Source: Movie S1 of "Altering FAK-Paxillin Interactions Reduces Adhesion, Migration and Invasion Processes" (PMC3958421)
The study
Focal adhesion kinase (FAK) is a signalling protein found at focal adhesions, the sites where a cell attaches to the matrix beneath it. The authors compare mouse embryonic fibroblasts that lack FAK with the same cells given back either normal FAK or a FAK mutated in its paxillin-binding sites, and examine adhesions, signalling and cell behaviour.

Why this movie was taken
It shows the FAK-/- fibroblast, without any FAK put back, for comparison with the two other cell types. The cell expresses CFP-paxillin, a marker of focal adhesions. Cells were grown to confluence on fibronectin-coated coverslips and scratched with a pipette tip before imaging at 37°C. Live TIRF microscopy shows only fluorescence close to the coverslip. Single panel; the display appears inverted, so stronger signal is darker. One image per minute for 1 h (60 frames). No clock or scale bar is printed, and the direction of the scratch is not given.

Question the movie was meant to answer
In a cell without FAK, how do the paxillin-labelled adhesions behave over one hour, where in the cell, and how long do individual ones last?

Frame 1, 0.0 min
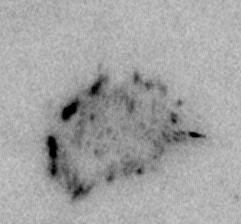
This fibroblast grips fibronectin through focal adhesions, where integrins spanning the membrane are coupled by talin, vinculin and paxillin to contractile actin bundles. In a migrating cell, small adhesions normally form under the advancing edge, and some mature under myosin tension while others disassemble. FAK, bound to paxillin and working with Src, promotes that turnover; in another study, adhesions in FAK-/- mouse fibroblasts lasted significantly longer than in FAK+/+ cells, and slow turnover is thought to hamper their migration (PMC3430618). The movie tests how long adhesions last when FAK is missing, with CFP-paxillin reporting where they assemble at the basal membrane.

At the start, the cell holds on almost entirely at its rim. Along one flank, three thick, elongated plaques carry the strongest paxillin signal, suggesting mature adhesions, probably under tension. A ragged cluster occupies the corner next to them. Opposite, a narrow, tapered adhesion anchors a pointed tip, and its alignment with the cell's long axis suggests pulling from inside. The margins between have only small, weaker adhesions, which could be newly forming or dissolving. Beneath the cell body, paxillin is diffuse with a few faint spots. No broad, adhesion-lined front marks a clear direction of travel, and one frame cannot reveal adhesion age or turnover.

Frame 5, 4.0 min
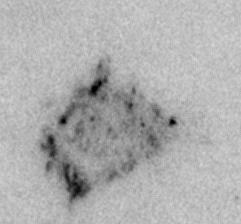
The cell releases its pointed end and redistributes its grip, showing that adhesions can disassemble within minutes without FAK. The tapered tip adhesion thins, shifts inward and is gone by 3 minutes as the margin retracts. Contractile actomyosin probably pulled it while its bond to fibronectin weakened. A small neighbouring adhesion persists and strengthens, becoming the new corner anchor. Weak adhesions along the adjoining margins also fade.

On the opposite flank, the middle plaque loses paxillin progressively from one end, leaving a compact remnant, while the plaque below it weakens and fragments. The uppermost plaque holds, with faint paxillin extending outward beyond it, perhaps under a small protrusion. The ragged corner cluster builds into elongated streaks, so general bleaching or focus loss cannot explain the fading elsewhere. Strong paxillin signal therefore did not predict stability: neighbouring plaques have different fates, perhaps reflecting local tension, calpain cleavage or FAK-independent signalling through Pyk2 or Src.

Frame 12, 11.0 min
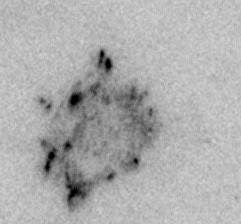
The cell moves its grip outward on the plaque-bearing flank while giving up the opposite corner, so without FAK it is shifting its hold toward one side for now. The faint paxillin beyond the uppermost plaque resolves into two streaks by 6 minutes and strengthens to 11 minutes, while the plaque behind dissolves. This supports the earlier suggestion of a protrusion there. Another adhesion assembles beside that plaque between 6 and 8 minutes, quickly becoming dense, as the middle plaque's remnant fades. A separate pair of spots appears beyond the former edge, suggesting that protrusion is spreading along this flank, and the remains of the lowest plaque rebuild into an elongated adhesion.

The opposite corner anchor, which had strengthened earlier, is lost between 6 and 8 minutes; its margin then retracts and rounds, with small adhesions appearing along the adjoining lower edge. New outer adhesions probably take over traction as contractility pulls the released side in. The uppermost plaque thus lasted about 10 minutes after recording began, a minimum lifetime, whereas the ragged corner cluster persists.

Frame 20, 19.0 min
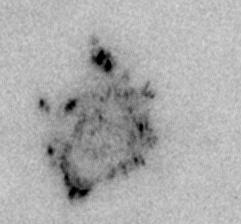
The cell reinforces its outermost adhesions at the upper tip while continuing to dismantle others and testing several edges at once. The two outer streaks, first distinct at 6 minutes, thicken into dense plaques, and faint paxillin appears beyond them by 18 minutes, probably marking further protrusion. They have already lasted about 13 minutes, consistent with maturation under tension. In the separate outer pair, the distal spot strengthens to about 15 minutes and holds, while the inner one almost disappears. The adhesion that assembled at 6–8 minutes on the same flank thins until about 17 minutes but survives.

Lower on this flank, an elongated adhesion loses its lower half by 16 minutes, leaving a small focus, and the spot inside it dissolves. The long-lived ragged corner reaches slightly further out until about 15 minutes, then loses its outer tip and condenses into two dense streaks as its margin draws inward, so persistence there does not mean a fixed position; contractility probably pulls it in.

The opposite side, which had retracted, assembles a persistent adhesion from about 13 minutes, plus small streaks along its margins.

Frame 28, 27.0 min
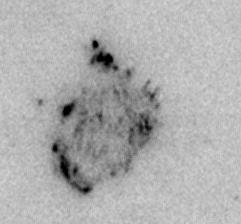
The cell dismantles its ragged corner and moves that grip along the neighbouring margin. The outer of the corner's two dense streaks dissolves by about 22 minutes and the corner rounds off, while paxillin builds into a long plaque on the adjoining flank; the inner streak shrinks to a compact focus that now forms the apex. A separate focus reappears just above the flank plaque at 22–23 minutes. Contractility is probably straightening the released edge, so load shifts to the remaining adhesions and may reinforce them.

At the upper tip, the faint paxillin beyond the plaques condenses into a distinct adhesion by 23–24 minutes and strengthens, supporting protrusion there; the two plaques behind it remodel into one lobed cluster without losing dense area. On the left flank, the isolated outermost spot fades from 24 minutes and is almost gone by 27, so that outpost fails, while the plaque inside it, in place since 6–8 minutes, enlarges again. On the right side, paired streaks strengthen and then weaken, and small adhesions along the lower edge disappear as it draws in.

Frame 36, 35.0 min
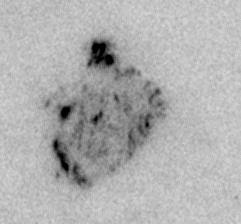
The cell concentrates its grip at the upper tip while giving up the lower corner. At the tip, the new outer adhesion broadens from 30 minutes, bridges to the plaques behind it and fuses with them into a dense cluster by 34–35 minutes, so paxillin is being added there faster than it is lost. At the lower corner, the apical focus weakens from about 31 minutes and is nearly gone by 35 as the margin draws in. The neighbouring flank plaque meanwhile joins the focus above it, probably because adhesions that still hold take up load and recruit more paxillin.

The left-flank plaque persists throughout, near its largest size. The failed outpost beyond it disappears, but faint new paxillin collects closer in from 32–34 minutes, suggesting another attempt at protrusion. On the right, the paired streaks weaken, the inner one more than the outer, while small adhesions spread along the advancing upper margin.

Beneath the cell body, discrete adhesions strengthen from 30 minutes, so assembly is not confined to the rim.

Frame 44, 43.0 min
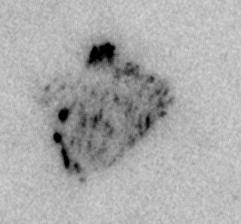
The cell keeps its heaviest grip on the tip and left flank while extending weaker contacts along two other margins. On the right, many small adhesions populate the upper margin and corner as the edge keeps moving outward, continuing the advance of the previous minutes, which suggests actin-driven protrusion with new adhesions assembling beneath it. Faint spots also spread beyond the left-flank plaque, supporting the renewed attempt there, though none has matured. That plaque is the adhesion that assembled at 6–8 minutes: it has held for about 36 minutes while shifting gradually along the flank, away from the tip, by sliding or by adding paxillin at one end and losing it at the other.

The lower flank plaque thickens at its upper end by 38–40 minutes, then narrows in the middle and splits into a round focus and a streak by 43–44. The joined structure thus lasted about eight minutes, and one adhesion can lose paxillin locally while both ends persist, perhaps because tension or turnover signalling varies along it. At the lower corner, two small contacts strengthen around 39–41 minutes and then fade, while its adjoining edge straightens, probably under contractile tension. Beneath the body, the strongest adhesion weakens into fainter streaks, while the tip cluster becomes compact.

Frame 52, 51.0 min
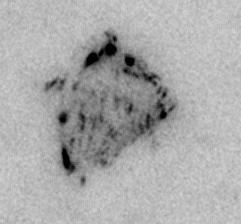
The cell builds a new band of adhesions along its upper right side, consistent with the protrusion suggested there. Weak paxillin beside the tip condenses into a spot by 46 minutes and a dense plaque by 50, while a row forms along the margin behind it. Faint signal outside that row suggests the edge has moved past it, and one adhesion at the right corner also strengthens. At the tip, the compact cluster resolves into two dense plaques joined by a thin bridge, with small new adhesions ahead by 50–51 minutes.

Beyond the left flank, scattered spots organise into oblique streaks from about 46 minutes, so this attempt is gaining a firmer hold, while the older plaque inside, now more than 40 minutes old, begins to shrink. The round focus left by the lower plaque's split, still strong at 44 minutes, is gone by about 48, so only one end persisted; the streak below thickens, perhaps taking up its load. The lower corner loses its small contacts; a single new one condenses by 50 minutes and is already weaker at 51.

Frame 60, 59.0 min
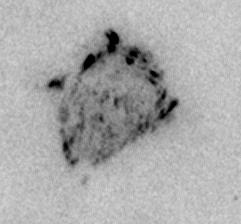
The cell keeps transferring its grip outward along its upper edges while dismantling adhesions lower down. At the tip, the small adhesions ahead of the plaque recruit more paxillin, touching it by 52–53 minutes and growing as that plaque shrinks. Along the upper right margin, a second adhesion forms outside the dense plaque from 54 minutes and grows as the older one shrinks, while the inner row dissolves. At the right corner, a thin streak thickens into a long plaque, consistent with maturation under tension. The left outpost condenses into a dense anchor, so that attempt succeeded. As it does, the old left-flank plaque inside it dwindles to a faint patch: an adhesion traceable from 6–8 minutes, it lasted about 50 minutes.

The lower flank plaque stays dense until 56 minutes, then fragments by 58: a grip held in changing form for more than 30 minutes fails quickly, perhaps once load shifts elsewhere. The single lower-corner contact fades within minutes. Without FAK, adhesions still turn over, with lifetimes from minutes to about 50 minutes; one cell cannot say whether losing FAK alters that range.

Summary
This fibroblast holds fibronectin through integrin adhesions that recruit paxillin, and it changes position by building some while dismantling others. Without FAK, both processes continued. At 0 min, thick plaques on the left flank, a ragged lower corner and a pointed right end carried most of the grip. The pointed end was released by 3 min, and its replacement anchor by 6–8 min, so that side retracted. At the upper tip, streaks distinct by 6 min thickened, gained an adhesion ahead by 23–24 min and fused into a cluster by 34–35 min, which resolved into two linked plaques by 51 min. The lower corner reached outward until about 15 min, then lost grip and drew inward. A left outpost failed by 27 min, but another attempt there formed a dense anchor by 59 min. From about 30 min the upper right margin advanced and filled with adhesions. By 59 min the cell's centre had moved toward its upper edges by about a fifth of its width, probably through protrusion there and contraction below.

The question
The movie answers this for one cell. Adhesions are mainly peripheral, with weaker ones beneath the body, and they turn over: assembly dominates at the upper tip and, later, the upper right margin, and loss at the right end early (0–11 min) and the lower corner later (from about 16 min). Some contacts last only minutes. The original uppermost plaque lasted at least 10 min, the lower flank plaque more than 30 min in changing form, and one left-flank plaque about 50 min, from assembly at 6–8 min to near-disappearance at 59 min, while shifting along the flank. Lifetimes are approximate because adhesions merge, split or outlast the recording, and the densest signals are saturated. Adhesions in FAK-/- fibroblasts have been reported to last longer than in FAK+/+ cells (PMC3430618). The companion movies do not show that here: about 30% of the densest paxillin area stayed in place over 10 min in this cell, against about 60% in the cell with normal FAK and 40% with mutated FAK. This overlap counts moving adhesions as lost, and one cell of each type cannot settle the effect of FAK.

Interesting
First, adhesions at the tip and upper right margin were replaced by new ones outside them as the older ones shrank (52–59 min). This could be a handover of load, or sliding of one structure. The sequence is clear, the mechanism uncertain; paxillin photoactivation with traction microscopy would separate these.

Second, neighbouring adhesions on one flank had very different fates. The left-flank plaque lasted about 50 min, while the lower flank plaque split by 43–44 min; its upper focus vanished by about 48 min while the lower streak thickened. Tension or turnover signalling may differ between and within plaques. I am confident of the fates, not the cause; a vinculin tension sensor, plus Pyk2 or Src inhibition, could test it.

Third, discrete adhesions strengthened beneath the body from 30 min and spots remain at 59 min. They might be fibrillar adhesions remodelling fibronectin, or closer membrane contact in the TIRF field. My confidence is low; tensin and α5 integrin labelling, with a membrane marker, would help.

